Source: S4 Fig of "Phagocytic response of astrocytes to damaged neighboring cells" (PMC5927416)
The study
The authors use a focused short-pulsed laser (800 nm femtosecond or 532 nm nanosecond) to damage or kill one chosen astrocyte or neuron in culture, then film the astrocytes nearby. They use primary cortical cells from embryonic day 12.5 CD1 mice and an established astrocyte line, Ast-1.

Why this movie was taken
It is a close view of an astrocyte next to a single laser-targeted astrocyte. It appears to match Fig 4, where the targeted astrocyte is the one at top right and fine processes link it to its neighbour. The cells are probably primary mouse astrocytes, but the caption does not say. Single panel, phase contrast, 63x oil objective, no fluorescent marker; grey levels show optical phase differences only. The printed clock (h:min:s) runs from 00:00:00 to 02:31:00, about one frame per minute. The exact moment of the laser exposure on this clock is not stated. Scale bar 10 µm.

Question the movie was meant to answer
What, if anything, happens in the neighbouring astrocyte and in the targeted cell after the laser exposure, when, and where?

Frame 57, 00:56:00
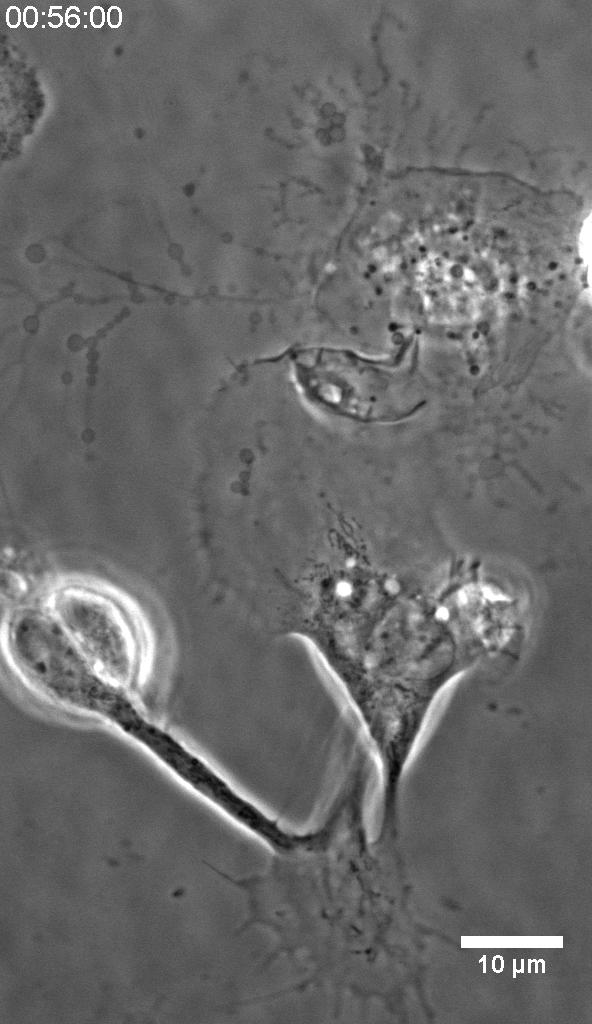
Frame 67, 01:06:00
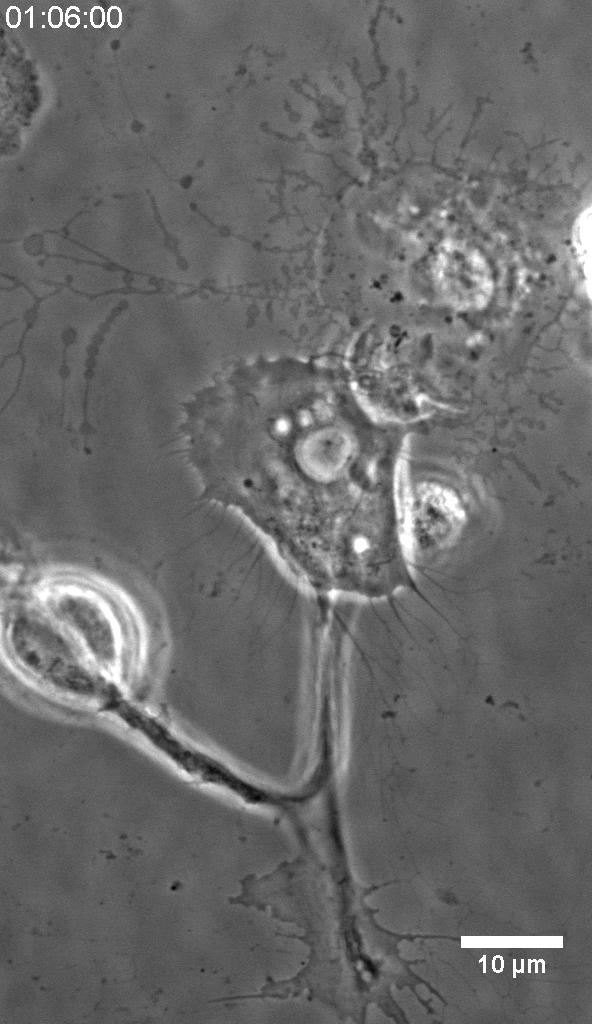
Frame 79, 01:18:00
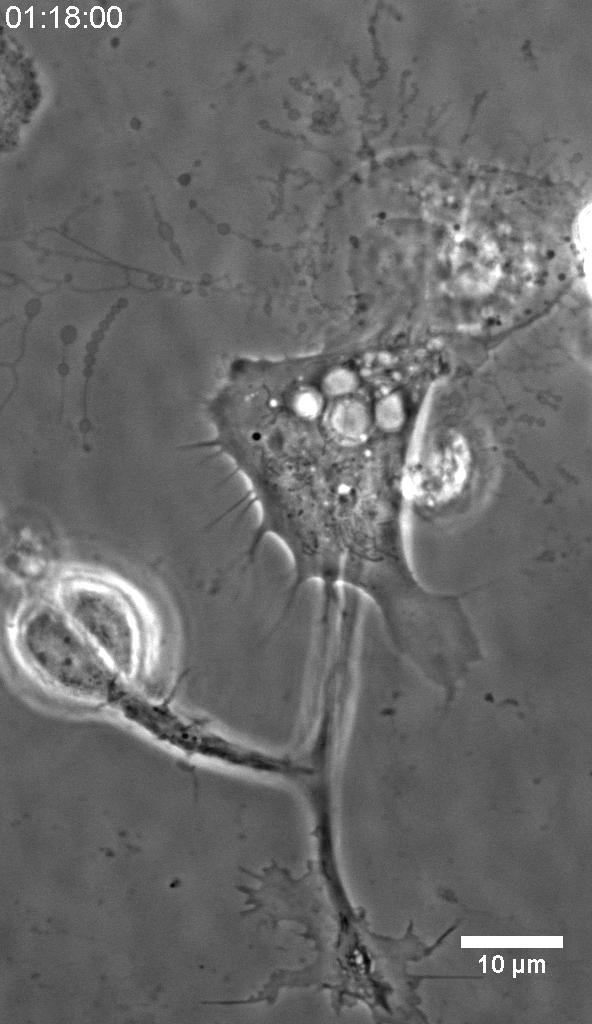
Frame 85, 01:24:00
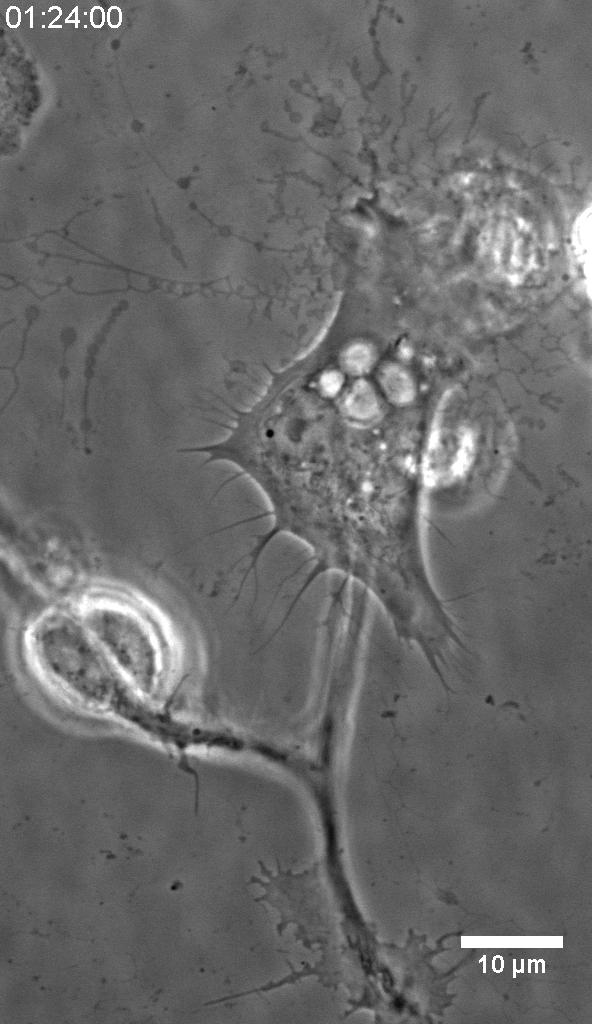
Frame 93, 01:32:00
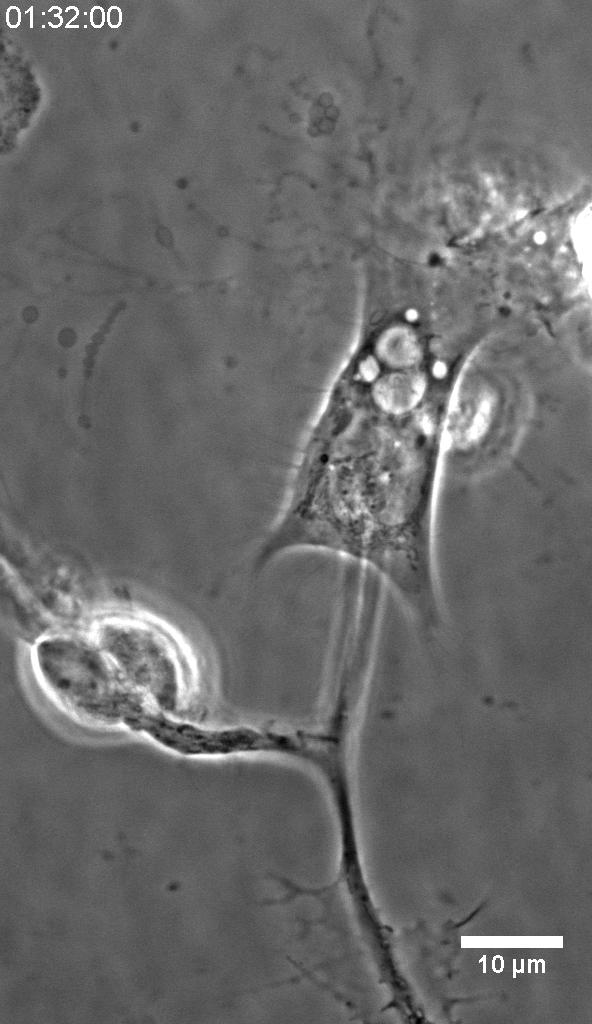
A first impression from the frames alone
The departing astrocyte appears to tow out a new branch from a neuron-like process, making a Y-shaped arbor. Seen: at frames 44-48 only a thin strand and a junction link the two cells. Parallel pale strands extend along the neighbour's flank at frames 52-57 as its rear comes forward. By frame 67 a straight arm about 20 µm long joins the process to the neighbour's rear. At frames 117-129 this arm is thick, dark and continuous in texture with the process, and it ends in a free hook. At frames 138-152 it lengthens again from roughly 8 to 20 µm without breaking. Known: external tension can elongate neurites ('towed growth'). Inference: a glial cell moving to a corpse pulls a lasting collateral from another cell, so debris clearance could reshape nearby arbors. Alternatively, the arm is the neighbour's own tail or a mixed structure.

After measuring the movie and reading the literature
Neighbour's attached process peels off moving astrocyte
In one film, the tip of a neuron-like cell already stuck to an astrocyte's side peels into a side arm as the astrocyte leaves, then shortens and lengthens again as the astrocyte returns and leaves; a new lasting branch is not shown, and the pull itself was not tested.

What cannot be tested comes first: there is no dye, force measure or laser cut, and the astrocyte never lets go for good. Ownership, tension and branch survival are inferences from one arm in one movie.

A neuron-like third cell lies beside the astrocyte that feeds on the laser-killed cell. Its process ends against the astrocyte's flank from the first frame, and by frames 16-40 a spread foot and a thin side strand sit there. The contact precedes the reported event.

The Y is real. At frames 56-58 two dark strands stand side by side: the astrocyte's tail, which lets go and retracts, and a strand joined to the third cell's foot, which stays. So the arm is not simply the astrocyte's tail. Nor does it grow steadily: it goes from 10.3 to 17.8 µm in two minutes, best read as an attached edge peeled bare, then stays at about 17-21 µm (partly by eye).

Meanwhile the branch point rises about 12 µm. I had read this as pure towing, but my own numbers do not allow it. The junction rises at frames 70-90 with the astrocyte's rear still, and at frames 126-137 with the arm's tip nearly still. Contraction of the arm or movement of the third cell must contribute; the latter was not measured.

For half an hour the arm is raised out of focus, then drops into focus while fixed debris keeps its sharpness. It shortens from 17.7 to 10.3 µm, thickens from 0.83 to 1.13 µm and keeps its summed darkness within about 20%, as slackening material would. The 'free hook' is still tied to the astrocyte by a wavy strand.

The last extension, 10.1 to 17.8 µm in 14 minutes, is uneven, and an astrocyte-margin strand fuses with the arm and becomes its upper part. It cannot be credited to neurite growth alone.

None of four other movies repeats this. S7 shows a neurite forked onto an astrocyte without withdrawal, so a Y needs no towing.

The paper pictures the arm in four Fig 4 panels without mention. Tension-driven neurite growth and towing by a moving target cell are long known.

Verdict: a pre-attached process peeled into a reversible tether is the best reading (0.6). A newly grown, lasting branch is not shown (0.12). What is left as new is one undescribed case with a phagocytic astrocyte as the moving cell.

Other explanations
(a) Towed growth of a new collateral. For: about 33 µm/h is below the about 400 µm/h that pulled axons sustain; no break; width again 0.83 µm at f151-152. Against: first lengthening takes about 2 min from a pre-attached edge; no steady growth f64-106; shrinks when the astrocyte returns; last lengthening is mixed with an astrocyte strand; mass addition unmeasurable. 0.12.
(b) Third cell's own contraction or body movement moves the junction and arm. For: the junction rises while the astrocyte rear is still (f70-90, f126-137); the cell body shifts. Against: the rapid f58-60 change coincides with astrocyte tail release, and the last lengthening with its withdrawal. As sole cause 0.12; as contributor likely.
(c) Arm is the astrocyte's own tail or retraction fibre. For: it joins the astrocyte rear; an astrocyte-margin strand contributes at f137-152. Against: the real tail is seen beside it at f56-58. Whole arm 0.08; part of the late upper arm likely.
(d) Unpulled branching of the growth cone on the astrocyte. For: S7 fork, active veils. Against: tight timing at f58-60. 0.07.
(e) Focus, drift or splice artefact. Excluded for the arm itself. 0.01.

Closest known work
Nearest opened: PMC4532915 (Heidemann and Bray 2015; passages): pulled neurites elongate, axons can be started de novo by tension, and a migrating target cell can tow an axon (citing Weiss 1941, Gilmour 2004). Same: a moving cell joined to another cell's process. Left as new: only that the moving cell is a phagocytic astrocyte and that the arm starts as a pre-attached edge; force and neuronal identity are not shown here.
PMC5561127 (Breau 2017; opened, passages): outside forces extend axons with tethered tips; there cell bodies move, in vivo.
PMC5478281 (abstract only): axon-axon zippering set by tension and adhesion; similar Y geometry, a lead only.
PMC5927416 (source, opened): same movie, arm pictured, not discussed; Fig 5 mentions pulling on a cut neurite.

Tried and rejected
Summed darkness as a mass gauge: roughly steady at f118-130 (409-582) but swinging up to three-fold elsewhere, so not used for mass addition. Whole-frame refocus at f116-117: rejected. Astrocyte tail as the whole arm: rejected at f56-58. Free-ended hook: rejected. Simple towing of the junction throughout: rejected by f70-90 and f126-137. Five literature searches gave no direct astrocyte-tows-neurite report; they match titles and abstracts only.

